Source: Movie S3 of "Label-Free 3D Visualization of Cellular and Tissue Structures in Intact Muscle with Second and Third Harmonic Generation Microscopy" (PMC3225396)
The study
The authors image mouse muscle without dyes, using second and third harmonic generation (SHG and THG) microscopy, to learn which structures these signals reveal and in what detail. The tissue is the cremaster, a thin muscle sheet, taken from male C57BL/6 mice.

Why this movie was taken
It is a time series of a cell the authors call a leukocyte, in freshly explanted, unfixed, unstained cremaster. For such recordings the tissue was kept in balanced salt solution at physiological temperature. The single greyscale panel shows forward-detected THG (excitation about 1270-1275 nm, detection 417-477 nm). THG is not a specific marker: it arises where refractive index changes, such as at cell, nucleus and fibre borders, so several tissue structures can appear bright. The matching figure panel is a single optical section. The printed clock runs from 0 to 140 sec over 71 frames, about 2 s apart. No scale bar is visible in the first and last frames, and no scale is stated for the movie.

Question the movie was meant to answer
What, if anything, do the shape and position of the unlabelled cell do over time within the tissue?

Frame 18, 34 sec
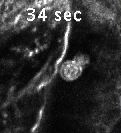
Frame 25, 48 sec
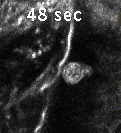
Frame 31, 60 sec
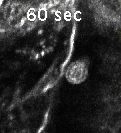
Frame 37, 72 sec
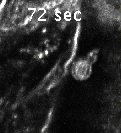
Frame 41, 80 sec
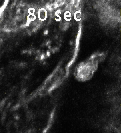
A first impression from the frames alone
The body keeps a closed rim beneath its protrusions, and the rim opens just as the body moves in. Seen: the round body's outline continues as a nearly complete circle under the lobe and cone (about 32 to 48 s). At 52 s several nested arcs lie on the side where the cone was withdrawn. A closed circle is visible again under the new lobe at 72 to 76 s. By 78 to 80 s this inner boundary is gone, the base widens and the cell becomes pear-shaped, and displacement follows. Known from other cells: a bleb can leave the old actin cortex behind at its base for a while, and a dense cortex or the nucleus can keep organelles out of a young protrusion. Inference: an internal barrier may decide whether a protrusion is only a probe or becomes a front, with commitment happening when the barrier opens. The notes describe a neck and an inner ring but not this boundary across the base. It could also be the nuclear outline, or the protrusion lying above or below the body within the section thickness.

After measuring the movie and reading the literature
Cell rim partly visible beneath one protrusion only
In one moving white blood cell, a faint curved line crosses the base of one of three protrusions, no stronger than the texture inside the cell, and it does not visibly open just as the cell starts to move.

The question is whether a leukocyte's round body keeps a closed wall beneath its protrusions, and whether that wall opens when the cell sets off. The labels and volume data that would identify such a wall do not exist for this cell, and the timing test that can be run came out against the idea.

One part is seen. While the cell holds out a narrow cone, a thin bright line crosses part of its base at the radius of the free rim, in 5 of 5 frames at 40-48 s. It is about half as strong as the free rim and fades on one flank. It is not stronger than texture inside the body: 22% of interior arcs score as high even after averaging. The nested arcs at 52 s are visible by eye, but score within texture, and similar arcs lie later on a side with no protrusion.

The other two protrusions do not match. Beneath the first, broader lobe the rim is bright at the shoulders and mostly missing between them, though single frames vary. Beneath the second lobe, which the body later follows, there is a brightness step but no separate line at 72-76 s, and no clear loss at 78-80 s. A synthetic rim was recovered only weakly at 78-80 s, so a faint line cannot be excluded. So a base line is found in 1 of 3 protrusions, and an opening in 0 of 1 successful ones. With drift removed, the rear edge advances from 68 s, about 10 s before the proposed opening, and does not speed up at it; the body narrows at 80-82 s. "The wall opens, then the body moves" is not supported.

What the line is stays untested. THG lights up any refractive-index border, and the measured optical section is 4.5 µm deep, so a protrusion leaving slightly above or below would show the body's edge through its base. Static cells in Movie S1 show closed rings, of the kind the paper assigns to nuclei, beside faint protrusions. I favour a nuclear edge or overlap in depth. A leftover bleb cortex is possible, but the line is under the later cone rather than the fresh lobe, the opposite of a fading scar.

Fig 3C shows the same cell and says only that pseudopodia form and retract. The nearest paper opened describes actin scars at bleb bases; another describes winner and loser protrusions in dendritic cells. What is left as new is a partial, unidentified line in one cell. Repetition cannot be tested in the other two movies. Interest is low.

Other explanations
A) Old actin cortex left at a bleb base (about 13%). For: the known bleb sequence includes such a scar, and the line is at the outer-rim radius. Against: the line is under the later cone (38-48 s) and weakest under the fresh rounded lobe (30-36 s); a fading scar would give the reverse order. THG does not report actin specifically.
B) A barrier that opens to commit the protrusion (about 4%). For: the body narrows at 80-82 s. Against: the successful lobe shows no separable base line already at 64-76 s; the first lobe also lacks one in its average, yet was withdrawn; the rear edge advances from 68 s, before 78 s, and does not speed up at 78-80 s. One successful protrusion only.
C) Chance alignment of interior texture (about 13%). For: single-frame scores lie near the interior null and 22% of interior arcs score as high even after averaging. Against: the line is positive in 5 of 5 cone frames at the radius of the free rim.

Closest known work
Nearest: PMC6375592 (opened): Dictyostelium blebs leave an actin scar at the old cortex position that fades as a new cortex forms. Same: a line left at a protrusion base. Differs: labelled actin, blebs, not a switch for commitment. Left as new: only a label-free, partial line under one cone of one leukocyte, of unknown identity.
PMC7265309 (opened): dendritic cells extend competing protrusions and keep the one the MTOC passes into. Same: internal organisation linked to winner and loser protrusions. Differs: microtubules, no base rim.
PMC12307229 (opened): central actin pool between front and nucleus in dendritic cells, with actin balanced against the front. Differs: it dilates a path under compression.
PMC3989058 and PMC9337749 (opened): bleb reviews; actin brushes at bleb necks and few endosomes in blebs in the first; in the passages read neither shows a rim that opens to commit.
PMC5109028 (opened): THG of human leukocytes; granules raise the signal. No protrusion dynamics in the passages read.
PMC5614560 (abstract opening only): 3D actin in neutrophil-like pseudopods.

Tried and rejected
An edge-gradient circle fit jumped between the inner and outer rings and was replaced by an inscribed circle. The border-position reference in a check failed from about 54 s (it locked onto other bright structures) and was not used; drift was taken from two tissue patches that agree within 1 px. The aspect ratio in a check includes the protrusion and was not used for body shape. The argument that the cone line is set apart by its persistence was tested against averaged interior arcs and failed (22% as strong). Saturation is not an explanation: about 0.2% of pixels or fewer near the cell in the sampled frames 16-41.

